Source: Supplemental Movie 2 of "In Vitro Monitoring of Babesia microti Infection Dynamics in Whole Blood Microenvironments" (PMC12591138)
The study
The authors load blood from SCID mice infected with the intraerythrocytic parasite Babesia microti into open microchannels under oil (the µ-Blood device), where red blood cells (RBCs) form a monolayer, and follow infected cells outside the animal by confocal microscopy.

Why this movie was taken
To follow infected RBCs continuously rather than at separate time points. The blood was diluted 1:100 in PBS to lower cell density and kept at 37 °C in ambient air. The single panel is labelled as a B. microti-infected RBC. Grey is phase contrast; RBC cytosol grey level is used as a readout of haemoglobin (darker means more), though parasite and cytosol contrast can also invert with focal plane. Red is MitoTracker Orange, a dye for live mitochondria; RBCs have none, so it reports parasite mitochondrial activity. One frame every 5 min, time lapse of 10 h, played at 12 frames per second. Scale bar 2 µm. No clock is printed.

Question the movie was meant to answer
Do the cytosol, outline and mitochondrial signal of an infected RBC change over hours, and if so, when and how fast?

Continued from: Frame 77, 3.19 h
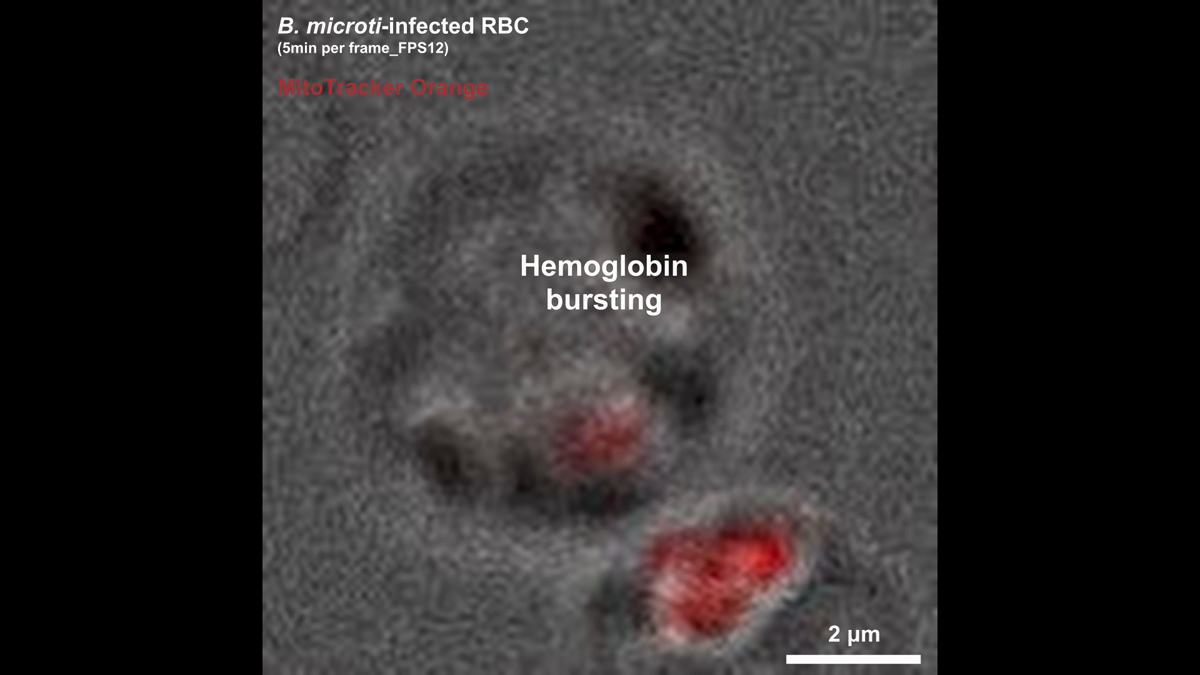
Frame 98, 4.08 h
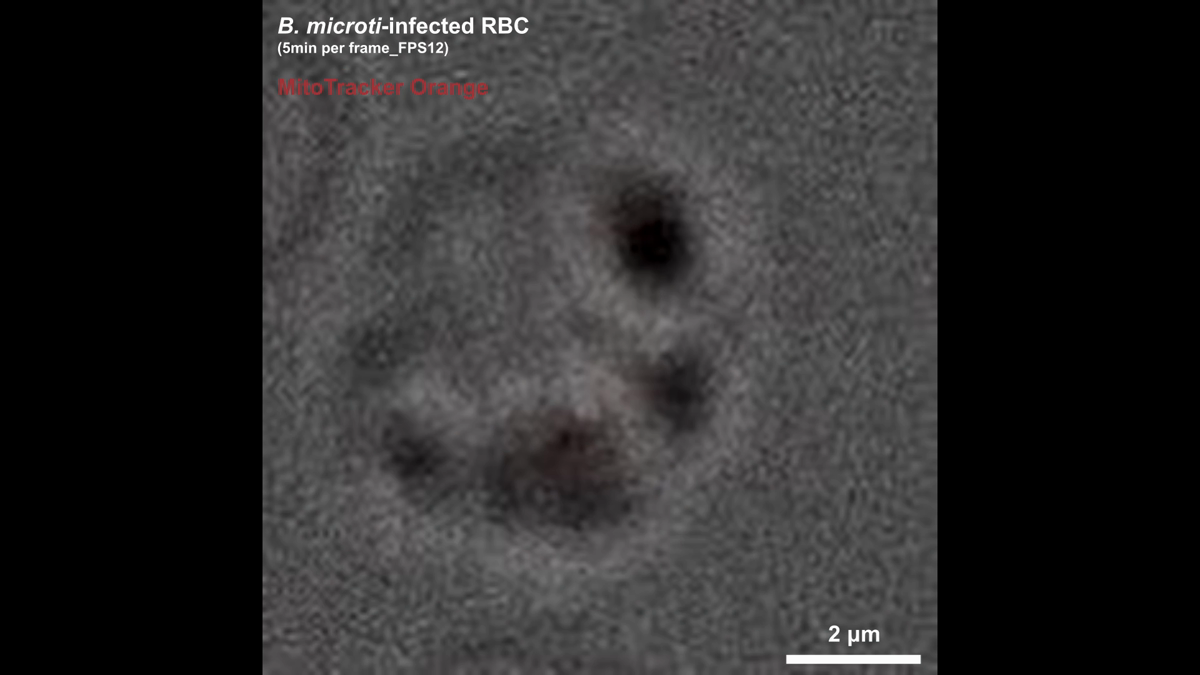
The ghost's remaining parasites are losing mitochondrial signal while staying where they are. The deeper parasite's mitochondrion dims by 3.36 h, roughly holds to about 3.5 h, then fades to a trace by 4.08 h. Its signal also spreads as it weakens, as if dye were leaving the mitochondrion for the rest of the parasite, although defocus would look similar. This is slower than the five-minute haemoglobin loss, as expected if a leaky host leaves the parasite exposed to PBS and its membrane potential runs down. Dye washout or bleaching could contribute, so death is not proven.

Four dark bodies persist around the margin of the fading outline with little change in size, and a fainter fifth patch lies on the flank that held the phase-bright body. Dissolved haemoglobin should have diffused away, so these are more likely retained parasites or condensed remnants. The deeper one's trace of MitoTracker signal lies within such a body, and the darkest carries a faint signal at 3.49 h, which favours parasites.

The strongly labelled outside body appears on the far side of the ghost at 3.28 h and is gone by 3.36 h, while the deeper parasite remains in place, so it is passing material rather than that parasite escaping. The authors' "bursting" label ends at about 4.03 h without any abrupt change.

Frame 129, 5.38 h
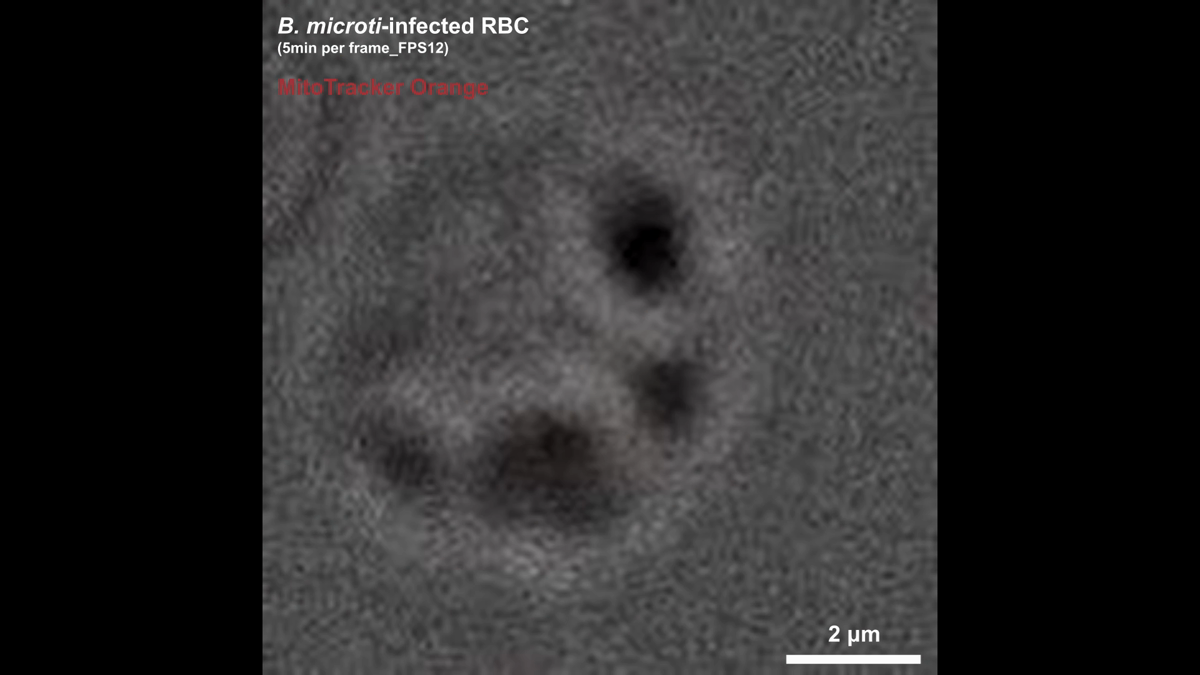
The lysed host has settled into a nearly static state: its ghost holds the parasite-like bodies in place for another 1.3 h while the last mitochondrial signal runs down. All four dark bodies keep their spacing and rough shapes, shifting together by only about 0.1 µm. Free particles of about a micrometre would diffuse many micrometres between frames, so the bodies must be held, probably by the residual membrane and skeleton, by adhesion to the channel floor, or both. Haemoglobin loss has therefore not led to dispersal of these bodies, and there is no visible egress, growth or division.

The deeper body's MitoTracker trace flickers but ends slightly weaker and more diffuse, with only faint haze toward its neighbour. Little or no membrane potential probably remains, although leftover bound dye, bleaching or defocus prevents a firm call of death. The interior stays at the grey level of the medium, so the host has not resealed around any detectable haemoglobin.

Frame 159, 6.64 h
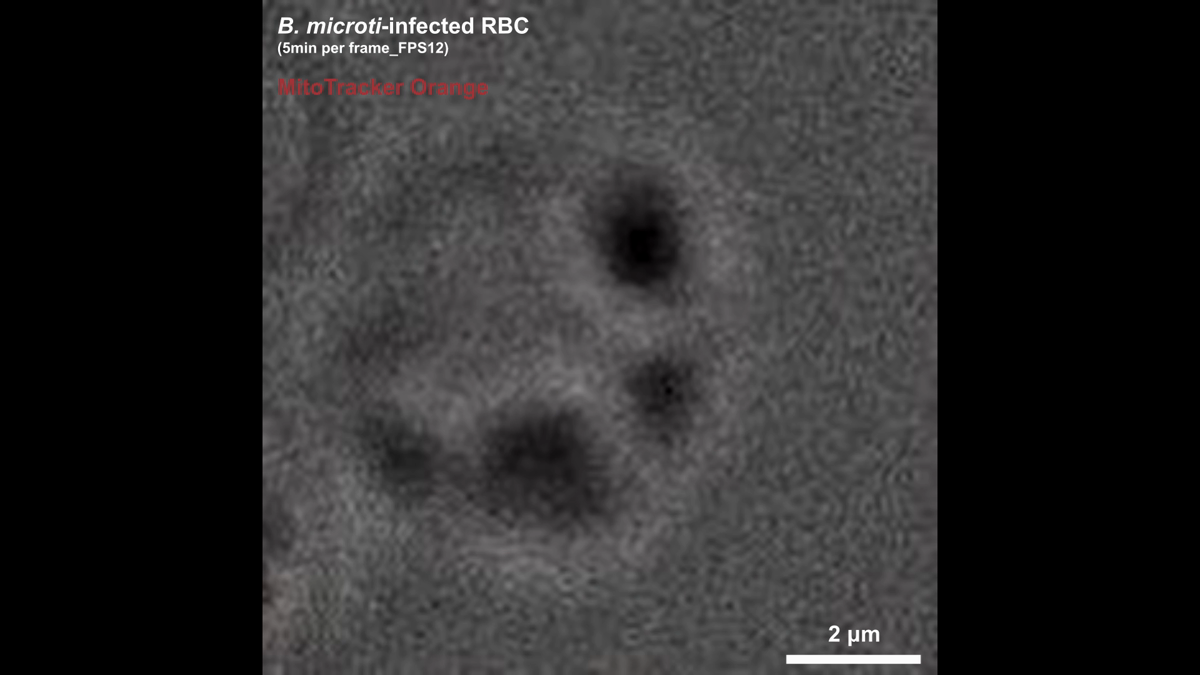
The parasite remnants in the ghost now lose their last detectable mitochondrial signal, completing the slow run-down that followed host lysis. The deeper body's MitoTracker trace is still faintly visible at 6.01 h, reaches background at about 6.2 h, and from then to 6.64 h stays at the detection limit. The body itself stays equally dark and in place, so the loss is not explained by its departure or obvious defocus. Its membrane potential has probably collapsed and the retained dye has leaked or bleached away. The roughly three hours from haemoglobin release to this point is therefore probably an upper limit on how long the mitochondrion stayed energised, and the parasite may have died earlier.

All four bodies keep their spacing and sizes, with no egress, growth or division, so the residual ghost or adhesion to the floor still holds them. Faint MitoTracker signal and a dark edge appear outside the ghost only at 6.64 h, probably a passing infected neighbour or free parasite, since no body has left.

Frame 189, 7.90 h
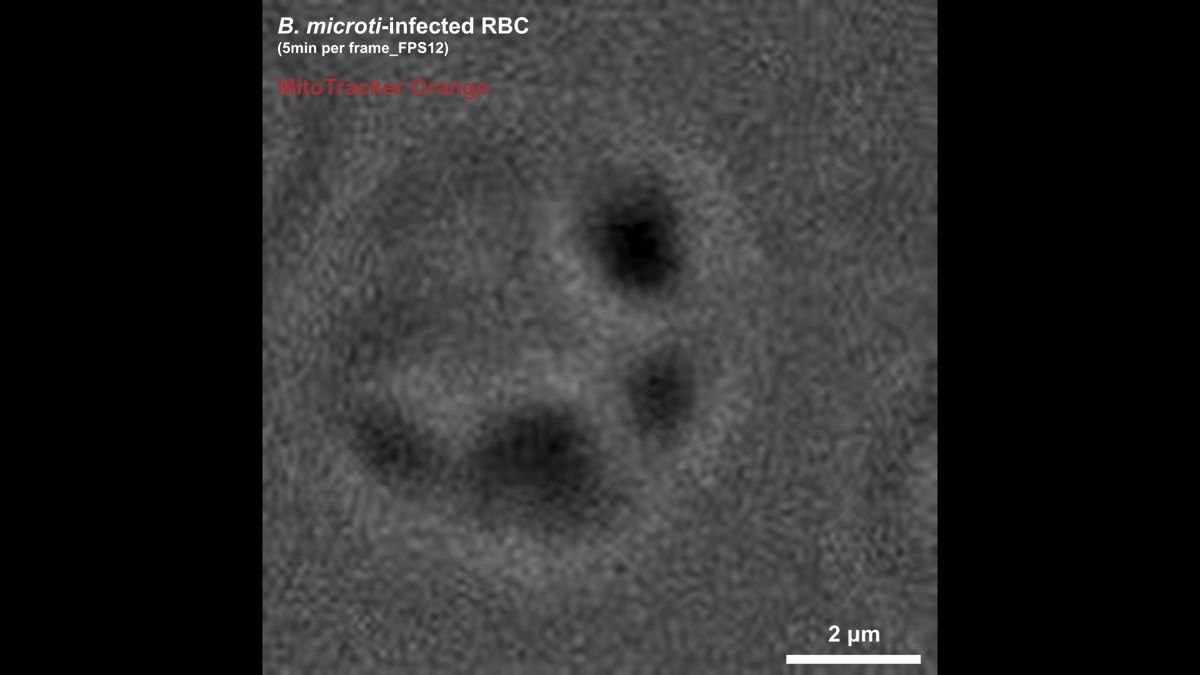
The lysed host and its parasite remnants are now essentially inert, with no growth, division, egress or further breakdown over another 1.3 h. All four bodies keep their spacing and approximate sizes, and the smaller shape changes come and go between frames, so they are not directed movement.

Unattached material keeps moving through the surroundings. A refractile body about 1 µm across, without MitoTracker signal, lies over the ghost's interior at 6.72 h and is gone one interval later, and smaller refractile particles pass outside the ghost at 6.85 and 7.69 h. At 7.82 h part of a faint rounded outline with one labelled spot lies beside the ghost for a single interval, probably a passing infected cell or another ghost. None of these moves the resident bodies, which supports the idea that they are held by the residual skeleton or adhesion. The labelled spot also shows that dye can still be detected at this time, so the remnants' lack of signal is not an imaging failure.

No MitoTracker signal returns in the remnants beyond flicker near background, consistent with lost membrane potential, though bleaching or dye loss means this is not proof of death. The labelled material outside the ghost at 6.64 h is absent by 6.85 h, which fits a passing neighbour or free parasite.

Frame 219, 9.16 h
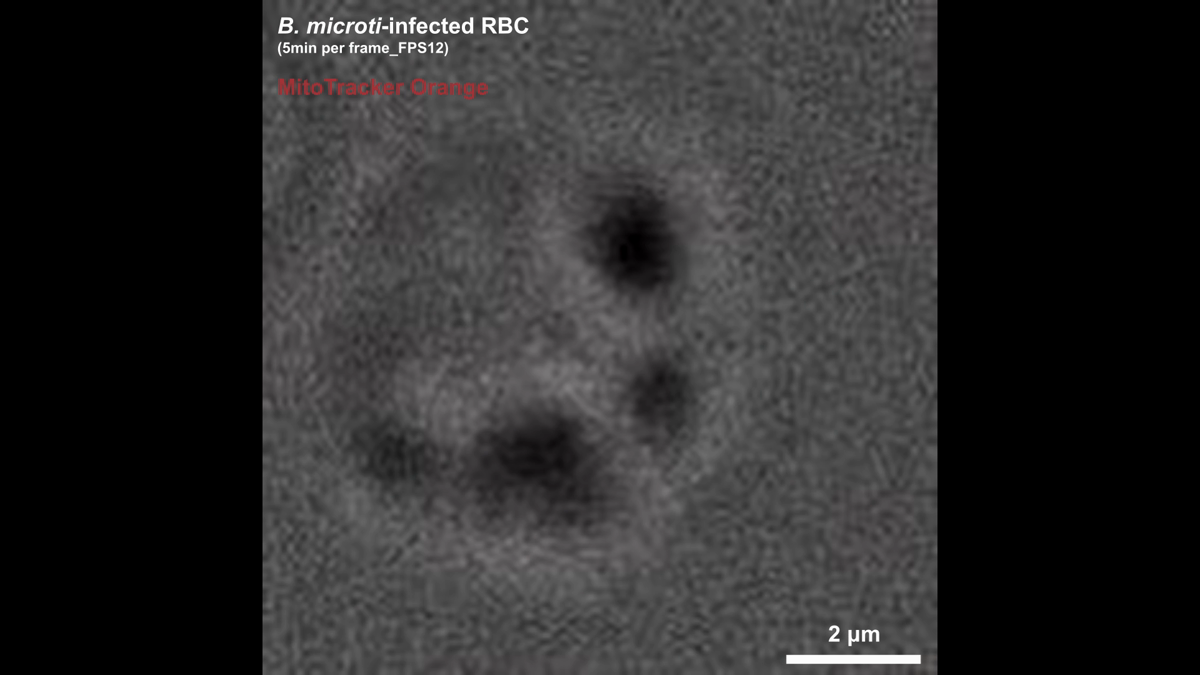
The ghost and its parasite remnants stay inert for another 1.3 h, with no growth, division, egress or further breakdown. All four dark bodies keep their spacing and approximate sizes, so whatever anchors them, residual skeleton or adhesion to the floor, still holds six hours after lysis. The interior stays near the grey level of the medium.

Two brief events occur over the ghost's interior. A refractile body just under 1 µm across with faint MitoTracker signal lies there at 8.11 h and is absent one interval later, and a smaller labelled spot without clear refractile contrast appears at 8.57 h, also for a single interval. Since every resident body stays in place, both are probably free parasites or labelled debris drifting above or below the ghost, rather than remnants reviving or leaving; entry through a membrane breach cannot be excluded. Their signal suggests that dye can still be detected this late, so the remnants have probably lost theirs locally, through depolarisation, leakage or bleaching.

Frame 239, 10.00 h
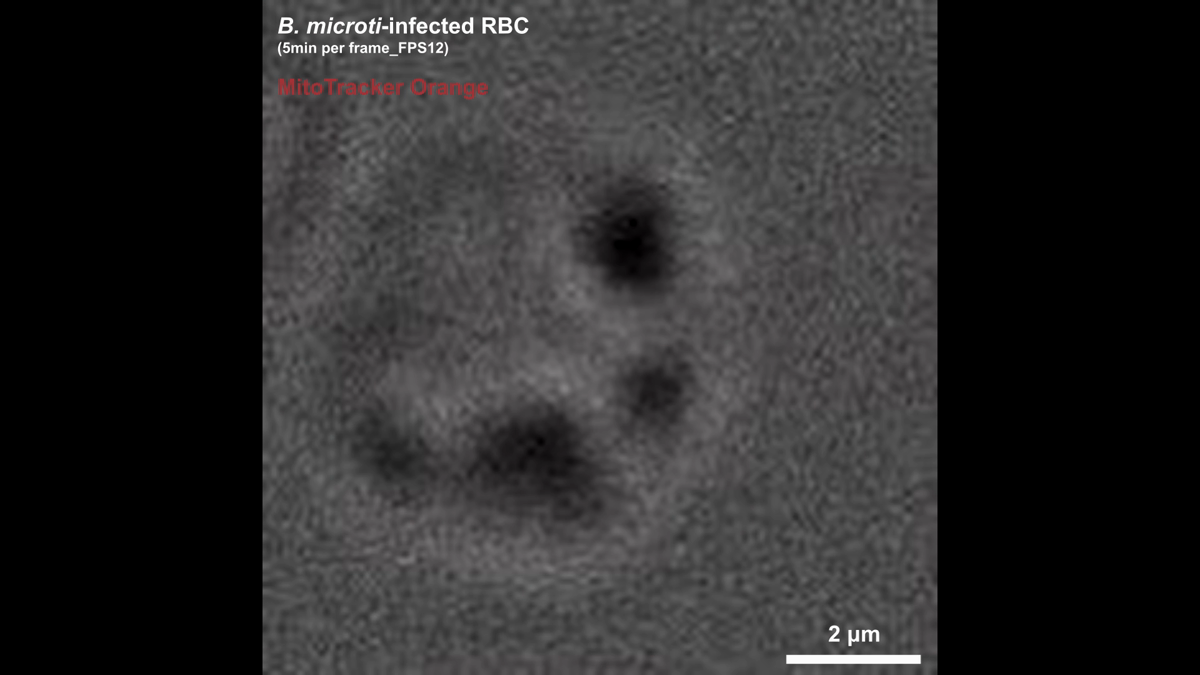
The ghost and its parasite remnants stay inert to the end of the recording. All four dark bodies keep their spacing and approximate sizes, with shifts of only about 0.1 µm, and no MitoTracker signal returns above background. Nearly seven hours after lysis they are still anchored, and none has visibly divided or left, so this host's rupture probably did not complete a productive infection cycle.

Taken together, the host kept its outline and haemoglobin for about three hours while its parasites' mitochondrial signals diverged. It then probably lost its haemoglobin within one 5-minute step. The strongest parasite signal outlasted that step, faded to a trace within about an hour and reached the detection limit some three hours later. That order suggests that lysis exposed the parasites to PBS and hastened their decline. However, this single cell, with no uninfected cell beside it, cannot separate parasite damage from host ageing, or lost membrane potential from dye loss.

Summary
A mouse red blood cell, a membrane bag of haemoglobin, hosts *Babesia microti*, whose mitochondria take up MitoTracker Orange when energised. For about three hours the host stayed closed, round and darker than the medium. Its cytosol grew darker relative to the medium, from about 85% to 73% of its grey level by 1.4 h, while its rim thickened; slow focus drift probably explains much of this. Its parasites held their places while their mitochondrial signals diverged: the one dominant at 0 h faded to a trace by about 2.2 h, while a deeper one became strongest from about 0.7 h. Between 3.03 and 3.11 h the host probably lysed, its cytosol paling to about 94% of the medium and its rim contrast collapsing within one 5-minute step and leaving a ghost. The deeper mitochondrion still shone at 3.11 h, fell by half by 3.19 h and to a trace by 4.08 h, and reached the detection limit at about 6.2 h. Four dark, parasite-like bodies stayed in the ghost until 10 h without visible division or exit. Lysis probably exposed the parasites to PBS and hastened their decline, but the cause of lysis is unknown.

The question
The movie answers it partly. All three features change. The cytosol and rim darken gradually to about 1.4 h, hold until 3.03 h, then alter abruptly by 3.11 h, inside the period the authors label "Hemoglobin bursting" (2.86 to about 4.03 h) but not at its start. Mitochondrial signal changes gradually and unequally before lysis (0.00 to 2.35 h), drops at 3.19 h, and then fades over about three hours (4.08, 5.38 and 6.64 h). The timing of the abrupt change is clear to within one frame. Its reading as haemoglobin loss is probable: focus also affects contrast, but a faint edge beside the cell looks the same across the step and the host's contrast never returns. One cell, with no uninfected control, cannot show whether the parasites caused it, how typical it is, or whether dye loss reflects parasite death.

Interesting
1. The four bodies in the ghost (5.38 and 10.00 h), and a fainter fifth patch, roughly match the places of the MitoTracker signals at 0.00 h, and the darkest lies where the first dominant signal faded. Parasites are optically less dense than cytosol but denser than buffer (PMC4650620), so they should darken when haemoglobin leaves. The host may have held four or five parasites, perhaps some of them one parasite's daughters, some losing mitochondrial signal before lysis. Confidence is moderate for parasites and low for common descent. DNA staining with z-stacks from the start would test this.

2. The host paled without visible swelling, yet its bodies stayed put for nearly seven hours. In *B. divergens*, by contrast, parasites leave within seconds, though some stay trapped (PMC6148197). Haemoglobin may have left through a small breach or pores while the skeleton or floor adhesion held the parasites. Confidence is moderate for retention and low for mechanism. Faster imaging with membrane and spectrin labels and sized fluorescent dextrans could distinguish these.

3. The deeper mitochondrion outlasted haemoglobin loss, then dimmed sharply within 5 minutes. PBS may lack the ions or nutrients that free parasites need. Confidence is low to moderate. Repeating this in plasma or culture medium, with a reversible potential dye and a viability dye, would test it.

